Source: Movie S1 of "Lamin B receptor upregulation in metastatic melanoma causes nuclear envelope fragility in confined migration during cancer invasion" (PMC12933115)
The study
The authors squeeze cultured human cells to a set height in a PDMS confinement device that mimics tight tissue spaces, film the nuclei live, and ask how the nuclear envelope behaves in benign and cancer cells and which envelope proteins matter.

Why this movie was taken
It compares benign and malignant lines from three tissues before and after confinement to 3 µm: skin (immortalized melanocytes, 1205Lu melanoma), breast (MCF10A, T47D) and prostate (RWPE-1, PC-3). Cells express mCherry-NLS (inverted grayscale, darker means more signal), a soluble nucleoplasmic protein that enters the cytoplasm if the envelope leaks, and GFP-cGas (green), a cytosolic protein that binds DNA exposed to the cytoplasm and forms foci there. Panels are side by side, benign left and malignant right; the movie opens on the skin pair and ends on the prostate pair, with the breast pair presumably between. Labels give the cell line and 'Confined'; the clock is in minutes and probably restarts for each pair. Arrowheads are the authors' marks for GFP-cGas foci. Confocal, 60 s between images, scale bar 10 µm.

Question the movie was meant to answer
What happens to the nucleus and to each reporter when cells are confined, and does it differ between the benign and malignant line of each tissue?

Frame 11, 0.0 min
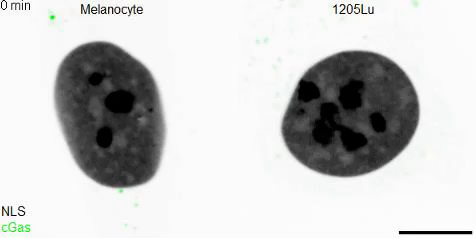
Each nucleus is intact and unconfined, holding its soluble contents behind a sealed envelope: two membranes fused at nuclear pores and backed by a lamin meshwork. Importins continually carry mCherry-NLS inward through the pores, so its distribution reports both import and barrier integrity. Here it fills both nuclei and is almost absent from the cytoplasm. It is densest in compact bodies that are almost certainly nucleoli, probably because the basic NLS binds their RNA. The melanocyte has a few compact nucleoli, while the 1205Lu melanoma cell has more, larger and irregular ones, some joined. That fits the high ribosome production common in cancer cells, though one nucleus cannot establish it.

GFP-cGas is the second sensor, binding chromatin wherever the cytosol reaches it. Only small, faint specks lie in the cytoplasm, one of them just outside the melanocyte's nuclear edge. Neither nucleus has a clear focus on its chromatin, so there is no sign of exposed DNA.

Both nuclear outlines are smooth, the melanocyte's oval and the melanoma cell's rounder, without blebs. Squeezing to 3 µm should flatten the nuclei, spread them sideways and raise envelope tension and internal pressure. The test is whether each envelope stretches and holds, or ruptures, spilling NLS and admitting cGas.

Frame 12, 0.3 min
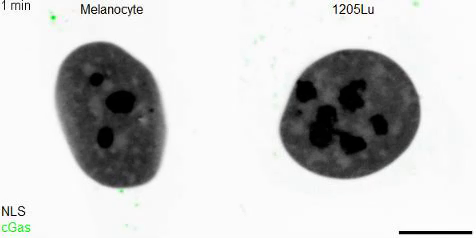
Both nuclei remain sealed at 1 min on the movie's clock, before the "Confined" label appears. mCherry-NLS stays inside with no cytoplasmic haze, and no GFP-cGas focus has formed on chromatin, so this interval serves as the resting baseline for leakage.

The melanocyte nucleus is nearly unchanged, with its nucleoli in the same places. The 1205Lu nucleus is slightly more restless: its outline is a few percent wider, and its nucleoli look different. The two left-hand lobes of the joined group now meet along a broad front, and the neighbouring nucleolus has a deeper notch. Nucleoli are liquid-like condensates that can coalesce, but a whole fusion within a minute would be fast. More likely the nucleus rolled or shifted slightly, perhaps pushed by the cytoskeleton, so the confocal plane now cuts these irregular bodies at another level. That would also explain the small widening, which is too slight to read as flattening.

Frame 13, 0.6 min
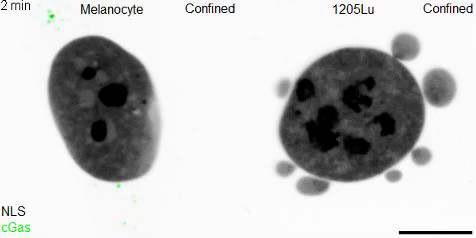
Confinement has begun, and the 1205Lu nucleus gives way locally while its envelope still holds. Within one 60 s interval it has put out about seven round blebs around its rim, while the main body has widened only a few percent. Compression probably raises nuclear pressure and pushes nucleoplasm out through weak or separated patches of lamina, inflating the membrane there. The blebs contain mCherry-NLS, but the cytoplasm stays clear and no GFP-cGas focus appears, so they look sealed rather than ruptured. They are paler than the nucleus, perhaps because they hold little chromatin or RNA to retain NLS, or because they are thinner than the optical section.

The melanocyte nucleus keeps its smooth oval outline, apart from a pale crescent along one flank. This may be a shallow bulge with little chromatin, or a sloping edge in a new focal plane. Its cross-section does not widen, so nothing here shows how strongly it was squeezed; a nucleus already lying flat in a spread cell would feel a 3 µm gap less.

The 1205Lu nucleoli look more ragged, through deformation or a shifted plane, while the melanocyte's stay compact.

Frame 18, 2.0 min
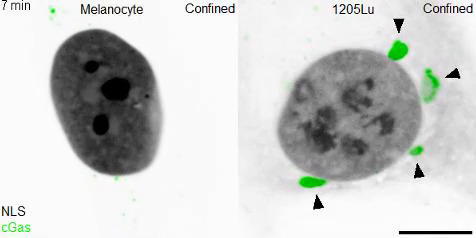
The 1205Lu blebs burst and the nucleus begins leaking into the cytoplasm. They first swell while sealed; at 4 min on the movie's clock the large lower bleb has collapsed, with a faint mCherry-NLS haze beside it. By 5 min most others have burst too, and the last large one goes between 6 and 7 min. The main nucleus pales slightly while the blebs fill, then much faster once they burst, so soluble protein is probably escaping through the bleb necks faster than import can return it. The outline shrinks by only about 2%, so chromatin and lamina still hold the shape. The nucleoli pale more slowly at first, as expected if they bind NLS.

GFP-cGas appears only after collapse and strengthens at four burst blebs, so these hold some DNA, although they may still be poor in chromatin. By 7 min a much fainter cGas spot also marks the burst bleb on the opposite flank. The bleb that burst last has no focus yet. cGas stays off the main chromatin, probably because it binds the first DNA it meets. No resealing is evident.

The melanocyte nucleus keeps its NLS and forms no foci: its envelope holds, though its unchanged cross-section leaves the strain on it unknown.

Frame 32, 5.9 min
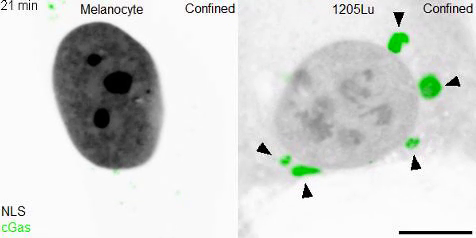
The 1205Lu nucleus keeps losing mCherry-NLS, with no recovery by 21 min, so lasting repair of its envelope is unlikely. Loss is fastest until about 12 min, then slows as the nucleus approaches the cytoplasmic level, as expected when two joined compartments equilibrate. The cytoplasmic haze persists while the melanocyte stays dark, so bleaching is a poor explanation. The nucleoli fade too, suggesting reversible NLS binding. The nucleus hardly shrinks, so proteins mostly diffuse out while chromatin and lamina probably maintain its shape.

A fifth strong GFP-cGas focus appears by 8 min beside the lower one, exactly where the last bleb burst a minute or so earlier. Its lag matches that of the other blebs, so its DNA was exposed late because that bleb ruptured late. The faint spot on the opposite flank brightens a little but stays far weaker, so little DNA is probably exposed there. In the largest focus, cGas spreads from the rim through the paler interior, probably as it gradually reaches buried chromatin, while the smallest becomes patchy. The main chromatin stays largely free of cGas, so leakage of nuclear protein does not mean all DNA is labelled.

The melanocyte still holds its NLS without foci.

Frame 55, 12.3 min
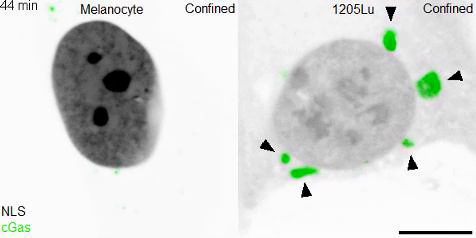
The 1205Lu nucleus has reached a leaky near-steady state. From 21 to 44 min its mCherry-NLS changes little, staying above the cytoplasmic level, with faint nucleoli. The residue may be bound protein or weak import balancing leakage. There is still no refilling, so no effective repair, and the nucleus keeps its size and round shape.

No new GFP-cGas focus appears, but the existing ones remodel. The hooked upper focus contracts into a compact oval, the smallest one shrinks to a fragment, and the largest stays mottled. Exposed chromatin is probably condensing or partly retracting, though cGas loss or movement out of focus could also shrink a focus. The cell margin draws closer beneath the nucleus, so the cell itself is still active or retracting.

The melanocyte's pale flank broadens from about 25 min, and by 29–36 min forms a distinct crescent that persists. Its outer contour barely moves, suggesting chromatin pulling back from the envelope or a thin, sealed bulge, although a sloping edge remains possible. After about 35 min the whole nucleus also pales by roughly a tenth. No haze reaches the cytoplasm and no cGas focus forms, so bleaching or a focal change explains this better than leakage, and the envelope still looks sealed.

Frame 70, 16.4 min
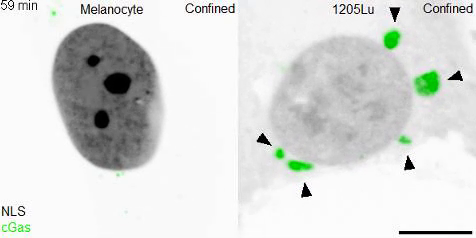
The 1205Lu nucleus remains leaky almost an hour into the recording, with no sign of repair. Between 44 and 59 min on the movie's clock its mCherry-NLS never clearly rises. The nucleoli instead lose contrast until only vague patches remain, as expected if loosely bound NLS is still being released, though bleaching or a small focal change could contribute.

No new GFP-cGas focus forms. The nucleus drifts slightly and all five strong foci stay beside its rim, so the exposed DNA is probably still tethered to the main chromatin through the old bleb necks. The upper focus becomes notched, then rounder, and the lower one shortens a little, so this DNA is still being slowly reshaped. The cell margin remains close beneath the nucleus and keeps changing shape, so the cell is still mechanically active.

The melanocyte nucleus keeps compact nucleoli and no cGas foci, but its mCherry-NLS pales further, to about three quarters of its starting signal. A leak of that size should haze the cytoplasm, as it did in 1205Lu, yet none appears, so bleaching or focus is the likelier cause. Its pale flank persists but hardly grows, which favours a stable, sealed deformation over a bleb approaching rupture.

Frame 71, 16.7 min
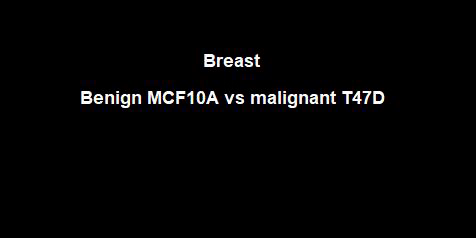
No cells are in view: the skin recording has ended and a title card introduces the breast pair, benign MCF10A against malignant T47D, so neither nucleus has new evidence. The skin pair was last seen at 59 min with the melanocyte envelope still sealed and the 1205Lu nucleus still leaking, its exposed DNA bound by GFP-cGas. Later repair in 1205Lu, or late rupture in the melanocyte, therefore cannot be excluded.

The breast pair tests whether that difference extends to epithelial cells. If malignancy itself weakens the envelope, T47D should bleb, lose mCherry-NLS and gain cGas foci while MCF10A holds. The lines also differ in other ways: from other work, MCF10A is basal-like and T47D is luminal, and lamina composition, nuclear size and resting height can all change how much strain a 3 µm gap imposes. One nucleus per line can illustrate a difference but not establish its cause.

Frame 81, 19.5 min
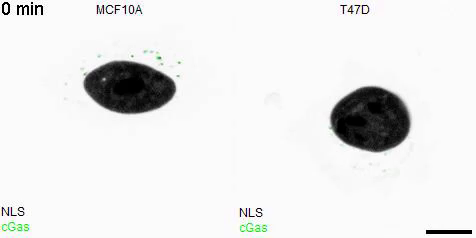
Both breast nuclei start sealed: the clock has restarted at 0 min with no "Confined" label, and mCherry-NLS fills each nucleus while the cytoplasm stays clear. MCF10A has one large central nucleolus in a lemon-shaped nucleus, roughly 20 by 11 µm, probably stretched along the axis of a spread cell. T47D has a rounder nucleus, about 17 by 14 µm, with several smaller dense bodies, probably nucleoli. Their cross-sections are similar in area, so any difference in flattening will depend largely on resting height, which this plane does not show.

GFP-cGas forms about a dozen specks around the MCF10A nucleus, mostly along one side, and fewer, fainter ones near T47D. With NLS retained and no focus clearly on chromatin, these are probably cytoplasmic aggregates, vesicles or small DNA fragments rather than signs of current rupture. Only new foci at the nuclear rim should count. The small NLS-poor spot inside MCF10A may be a nuclear body or an envelope infolding.

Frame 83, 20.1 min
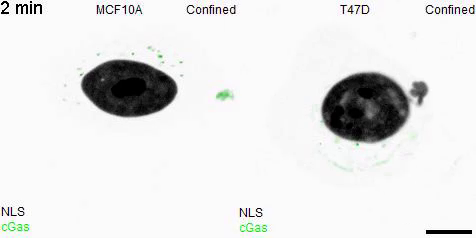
Confinement flattens both breast nuclei, and both keep their soluble contents. After an unchanged first minute, each cross-section widens within one interval, by roughly 10–15% in MCF10A and nearer 20% in T47D. This sideways spread is expected when nuclear height falls, and it probably stretches the envelope. mCherry-NLS stays concentrated inside without a clear cytoplasmic haze. The T47D nucleoli now look rounder and more separate among paler patches, probably because flattening brings more of them into one plane.

T47D also gains a lobed, NLS-containing body about 4–5 µm across, just outside its rim. It could be a sealed herniation whose neck lies out of plane, but the visible gap and irregular shape also allow a micronucleus or a fragment pressed into focus. It carries no GFP-cGas.

The cGas patch that appears about 10 µm from the MCF10A nucleus is probably displaced cytoplasmic or extracellular material, not chromatin exposed by rupture. T47D's faint cGas arcs lie in the cytoplasm or near the cell edge, so neither nucleus shows convincing DNA exposure yet.

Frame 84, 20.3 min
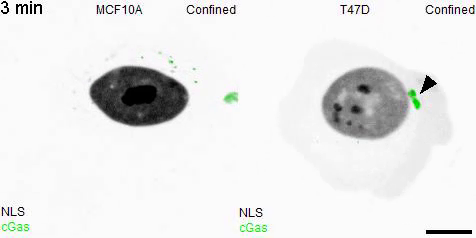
The T47D envelope ruptures between 2 and 3 min on the movie's clock: haze now fills the cytoplasm out to the cell margin, and the nucleus turns much paler. The size of this paling cannot all be leakage. The mCherry-NLS signal of the whole cell drops by more than a third in the same interval, although protein moving from nucleus to cytoplasm should stay in the cell, so a focal or intensity change exaggerates the loss. The nuclear outline barely changes, so soluble protein has escaped while chromatin and lamina probably hold the shape. The nucleoli now stand out because they release bound NLS more slowly.

The body beside the rim loses its NLS and becomes a compact, two-lobed GFP-cGas focus touching the nucleus (arrowhead). It therefore contains DNA now open to the cytosol. Because the main nucleus leaks at the same time, this favours a burst herniation over an isolated micronucleus or fragment, although a separate tear out of plane remains possible.

MCF10A shifts, and its cross-section widens by a further 8% or so. Its NLS is a little paler but its total signal is unchanged and no haze appears, so it is thinning as it flattens rather than leaking, and its envelope still holds.

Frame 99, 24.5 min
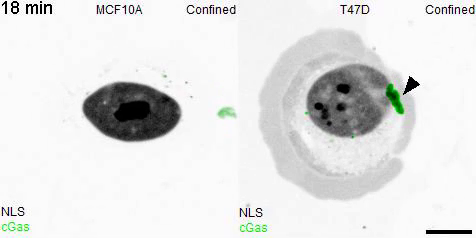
The T47D nucleus stays ruptured and keeps equilibrating with the cytoplasm. Between 4 and 6 min mCherry-NLS darkens in both compartments, which import alone cannot do, so the cell is coming back into focus or brightness. At 6 min the nucleus is still dense, so the early leak was modest. From 6 to 18 min the nucleus loses about a fifth more of its signal while the cytoplasm gains, so leakage outweighs import and no lasting repair shows. The nucleus still ends several times denser than the cytoplasm, which suggests a narrow opening or strong retention inside.

The GFP-cGas focus grows from two lobes about 5 µm long into an irregular rod near 7 µm, so more DNA is being exposed or bound. From about 13 min an NLS-poor wedge opens inside the nucleus facing it, perhaps where chromatin is being displaced toward the rupture.

Leaked NLS collects in a smooth peripheral rim around a pale granular zone, probably packed with organelles that exclude it. Rounded protrusions swell and retract at the cell margin, consistent with contractile blebbing.

MCF10A only drifts slightly: its envelope retains NLS, and its cytoplasmic cGas specks fade in place, probably by bleaching, without any gathering on chromatin.

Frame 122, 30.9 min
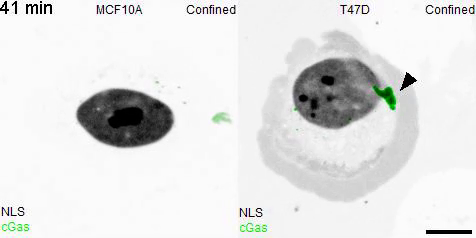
The T47D nucleus settles into a leaky balance between 18 and 41 min on the movie's clock, and the balance tips slightly back toward the nucleus. Nuclear mCherry-NLS stops falling at about 21 min and then holds or creeps up, while the cytoplasmic rim pales, so the ratio between them rises from about 3.6 to 4.3. Bleaching should fade both compartments, so import may now slightly exceed leakage, perhaps because the opening has narrowed. Thinner or lost cytoplasm could also lower the haze, and the nucleus is far from refilled.

The GFP-cGas focus reshapes without net growth: the rod beside the rim becomes a bent body whose inner end reaches the nuclear edge. The nucleus tapers toward it, so the exposed DNA is probably still joined to the main chromatin and under some pull. The NLS-poor wedge narrows to an oblique band by 33–37 min, then blurs, suggesting chromatin is still rearranging.

The cell margin keeps extending and retracting broad lobes, shifting NLS-filled cytoplasm around the nucleus, so the cortex remains active despite rupture.

MCF10A keeps its NLS and shape, with no focus on its chromatin.

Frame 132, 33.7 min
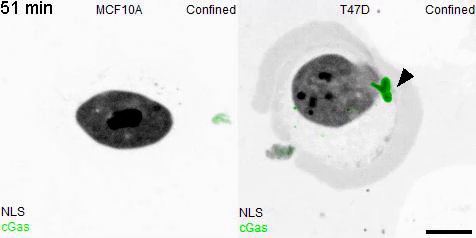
The T47D cortex now drives a much larger shape change, and the cell appears to shed a piece of cytoplasm. By 43 min a long NLS-filled protrusion extends from its flank. By 46–48 min only a narrow junction, if any, joins it to the cell, consistent with cortical contraction pinching it off. Between 49 and 51 min this roughly 12 µm lobe collapses into a granular remnant about 6 µm long containing NLS and GFP-cGas. It probably lost its fluid contents and left aggregated protein, so this cGas need not mark DNA.

The nucleus has not refilled, but its advantage over the cytoplasm keeps growing: the cytoplasmic mCherry-NLS falls by about a fifth while the nucleus holds steady, and the ratio reaches about 5.5. Net import through a partly narrowed opening would do this; loss or thinning of cytoplasm may contribute. Beside the rupture its upper edge indents by 49 min, and a paler shoulder stands out by 51 min, perhaps as chromatin draws back or is pulled toward the opening. The rim focus folds from a bent rod into a Y whose stem still meets the nucleus, supporting a continuing chromatin link.

The MCF10A envelope still holds.

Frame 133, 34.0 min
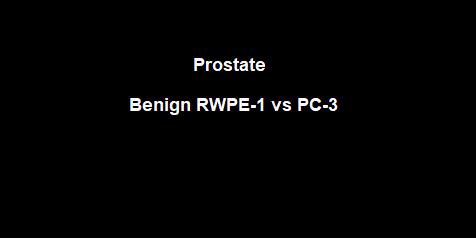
No cells are in view: the breast recording has ended and a title card introduces the prostate pair, benign RWPE-1 against PC-3. At 51 min on the movie's clock the MCF10A envelope was still sealed, while T47D had GFP-cGas on DNA at its rim and had only begun to regain nuclear contrast. Later repair or rupture is therefore unknown.

So far both malignant nuclei have ruptured and both benign ones have held, but by different routes: 1205Lu burst several blebs around its rim and lost most of its NLS, whereas T47D opened mainly at one site, sooner after confinement, and kept much more.

The prostate pair adds a partial control. From other work, RWPE-1 is immortalized with HPV-18 and PC-3, from a bone metastasis, is p53-null (PMC3308998). HPV E6 and E7 act against p53 and Rb, and loss of either has been linked to envelope rupture, but RWPE-1 keeps a wild-type p53 gene and can still raise p53 under stress (PMC3308998). So if RWPE-1 holds while PC-3 leaks NLS and gains cGas foci, weakened p53 is not enough by itself, but complete loss could still matter, and one nucleus per line cannot settle it.

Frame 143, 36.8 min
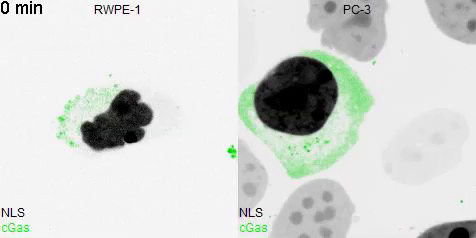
Both prostate nuclei start sealed: the clock is back at 0 min with no "Confined" label, and mCherry-NLS is concentrated inside each. RWPE-1 has only a very faint cytoplasmic haze on one flank, a baseline to remember when judging later leakage.

The usual shapes are reversed here. The benign RWPE-1 nucleus is lobed and deeply indented, whereas PC-3 is smooth, rounded and roughly twice as large in cross-section if the panels share a scale. RWPE-1's folds could be slack envelope that opens out under compression, buffering tension, or they could be weak points. PC-3 has less visible slack. Its large, partly joined dense bodies are probably nucleoli.

GFP-cGas fills PC-3's outer cytoplasm and thins around the nucleus, probably excluded by organelles, with a cluster of specks there. RWPE-1 has only a sparse, speckled pool, so a missing focus would be weaker evidence in that cell. Neither nucleus shows a clear chromatin focus. PC-3's neighbours also retain NLS, at varied expression levels.

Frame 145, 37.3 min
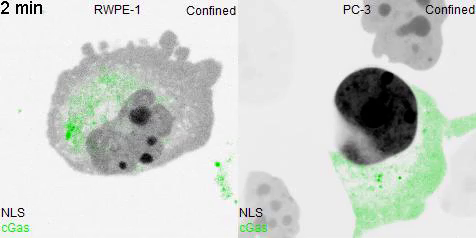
The benign RWPE-1 envelope ruptures between 1 and 2 min, as confinement begins, breaking the pattern of the first two pairs. Its mCherry-NLS almost equalizes between nucleus and cytoplasm within this single interval, faster than in either earlier rupture, so the opening is probably large or multiple. The protein stays within the cell margin, so the plasma membrane is largely holding, and the small blebs there suggest raised cytoplasmic pressure. The nucleus spreads and its clefts partly open, yet this slack did not protect it. Several nucleoli stay dark, probably because they bind NLS. GFP-cGas shows no clear focus on chromatin, as exposed DNA may be scarce or not yet bound.

PC-3 keeps its NLS dense, without clear cytoplasmic haze, although its cross-section widens by about a fifth, so it flattens without rupturing. One flank turns pale and blurred, with a darker patch. The soft edge, unlike the sharp outline of the 1205Lu blebs, suggests a sloping or folded part of the nucleus not yet pressed into the focal plane; a sealed herniation holding little chromatin is the alternative. It carries no cGas.

HPV E6/E7 could have weakened RWPE-1, but this movie cannot test that.

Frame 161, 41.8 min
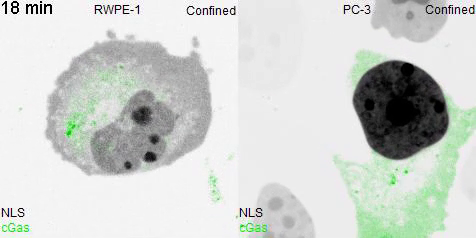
The PC-3 envelope holds while its nucleus spreads into the gap, and RWPE-1 stays leaky. PC-3's cross-section keeps widening slowly, by about 10% between 3 and 18 min, so under a nominally fixed height it is still creeping outward. Its total mCherry-NLS does not fall and the cytoplasm stays clear, so it is yielding rather than leaking. The pale flank has gone by 5 min, when the nucleus fills a rounded outline, and returns briefly as a blurred notch at 7 min. From 10 min that side is sharp and only gently concave, as expected for a sloping or folded part pressed into the focal plane. GFP-cGas gathers on no chromatin. The nucleus also shifts within its cytoplasm, exposing a cGas-filled lobe behind it, so the cell remains mobile.

RWPE-1's NLS remains only slightly denser in the nucleus than in the cytoplasm for 16 min, without refilling, so no effective repair shows. Its nucleoli still hold NLS. Faint cGas speckles overlie one nuclear lobe, more in some frames than others, but no compact focus forms, so leakage here has not produced clear DNA labelling. Its surface blebs become fewer, perhaps as cytoplasmic pressure eases.

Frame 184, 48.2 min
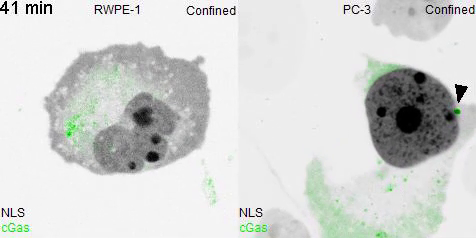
The PC-3 envelope, sealed for almost 40 min of confinement, now ruptures through late-forming blebs. The nucleus first keeps creeping outward, reaching an area about 16% above its early confined size by 27–28 min. Its total NLS is steady until then, so its slight early paling fits thinning. At 28 min, just as the spreading stops, an NLS-filled bleb emerges on a narrow neck beside a nucleolus, and by 29 min a second herniation grows from the opposite lower edge. As both enlarge the main nucleus shrinks by 3–4% and pales further, so nucleoplasm is probably flowing into them through small lamina gaps. By 35–37 min the second is a beaded chain ending in a round swelling. That swelling is gone at 39 min, the first bleb bursts by 40 min, and haze enters the cytoplasm. A GFP-cGas focus (arrowhead) marks the first bleb's neck from 40 min, so DNA there is exposed; the chain's site shows only a faint cGas smudge at 41 min. Sustained load or cell contraction may gradually open weak sites.

A string of NLS-filled beads with a trailing thread also glides through the field at about 24–34 min. It enters from outside and passes the neighbouring nucleus without a visible link, so it is probably a cell fragment or blebbing process rather than that nucleus herniating.

RWPE-1 stays leaky, without clear NLS refilling or a compact cGas focus.

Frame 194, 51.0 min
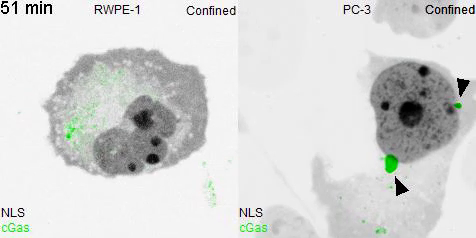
The PC-3 envelope stays open and a second DNA site becomes exposed. A new GFP-cGas focus (lower arrowhead) is present by 42 min just off the lower nuclear edge, where only a faint smudge lay at 41 min, and meets the nucleus by about 45 min. It roughly doubles in area between 43 and 46 min, then mainly changes shape. It marks the collapsed beaded chain, so that herniation held DNA which cGas reached later.

Diffuse cytoplasmic cGas fades almost completely over the same minutes. It had already dimmed slowly by about half while the envelope was sealed, probably by bleaching, but the loss now accelerates as the focus grows, so exposed DNA probably captures much of the remaining pool. The first focus stays small.

PC-3's nucleus loses mCherry-NLS steadily as its cytoplasm darkens, far more slowly than RWPE-1 did, suggesting narrow openings or chromatin plugging the necks. Its outline shrinks by about 4%, so it is partly relaxing. Its nucleoli begin to pale, and the flank above the new focus indents, perhaps as chromatin is drawn outward.

RWPE-1 remains leaky, without refilling. cGas brightens over one nuclear lobe in single frames at 45 and 48 min, but is gone a minute later each time, so this is not a lasting chromatin focus.

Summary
The nuclear envelope keeps imported mCherry-NLS in and cytosolic GFP-cGas off chromatin. Lamina and chromatin support it, while compression flattens the nucleus and probably raises its tension and pressure. All six nuclei began sealed (clock times, restarting per pair).

- Skin: 1205Lu formed about seven sealed blebs at the start of confinement. They burst mainly at 4–7 min, NLS leaked out until about 21 min, and five strong cGas foci and one faint spot marked burst blebs at the rim. The melanocyte's cross-section did not widen, and it held to 59 min; its NLS paled by about a quarter without cytoplasmic haze, so bleaching or focus is likelier than leakage.
- Breast: both nuclei widened. T47D ruptured at 2–3 min, mainly at one herniation, whose DNA gained cGas. It lost only part of its NLS, then regained some nuclear contrast over the cytoplasm, and its cortex apparently shed a cytoplasmic lobe at 43–51 min. MCF10A held to 51 min.
- Prostate: benign RWPE-1 leaked almost completely at 1–2 min without a lasting chromatin focus. PC-3 widened by a fifth, crept outward until about 28 min, then grew herniations, ruptured at 39–40 min and gained two foci.

No ruptured nucleus fully refilled. Nuclear bodies kept most of their shape and nucleoli released NLS slowly.

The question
Partly answered. In skin and breast the lines clearly differ: the malignant nuclei lost NLS to the cytoplasm and gained rim cGas foci, while the benign nuclei showed neither haze nor chromatin foci (44 min skin frame; 3 min breast frame). Prostate breaks the pattern, because both nuclei ruptured and the benign one went first (51 min frame). There the difference lies in timing and in cGas: RWPE-1 leaked early without a compact focus, PC-3 late with two. So across this movie, cGas foci separate malignant from benign better than leakage does. The authors' other wild-type and vehicle-treated 1205Lu cells also bleb, leak and gain rim foci, so that route recurs. Their other melanocyte-NLS film appears to show the same nucleus, so it adds no second case. With one main nucleus per line, differing and fading cGas signals, unknown resting heights and a melanocyte that shows no flattening, the movie gives examples, not frequencies or causes. One candidate cause comes from their companion films: a 1205Lu cell depleted of LBR keeps its NLS, and a melanocyte expressing mCherry-LBR gains rim cGas, again single cells.

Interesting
1. Leakage and DNA labelling separate. RWPE-1 leaked fastest without a compact focus, and cGas stayed largely off the main chromatin in the malignant nuclei. Herniated DNA may be the accessible target, since in other work BAF competes with cGas for DNA at ruptures and nucleosomes hold nuclear cGas inactive (PMC11123513). Moderately sure, as RWPE-1's cGas pool is sparse. Test: match cGas expression, image DNA and BAF, and deplete BAF.

2. PC-3 fails late. Its nucleus spread by about 16% after confinement began, and blebs appeared just as spreading stopped, while the main body shrank. This suggests the lamina yields slowly, then opens and vents nucleoplasm into blebs; added actomyosin load or a slowly falling gap could also contribute. The order is clear in one cell; the cause is a guess. Test: film tagged lamins and nuclear height in many cells with and without blebbistatin.

3. Ruptured nuclei refill poorly. In other work, repair takes a few minutes to a few hours (PMC9512039), scored by NLS returning to the nucleus (PMC8657813). Here 1205Lu and RWPE-1 showed none, PC-3 was followed for only about 11 min, and in T47D the nucleus-to-cytoplasm ratio rose from about 3.6 to 5.5, a possible partial repair. Sustained tension or chromatin plugging the necks may keep holes open. Confident that full refilling did not occur, unsure why, since import could also have failed. Test: image CHMP4B and an import reporter, then release confinement.

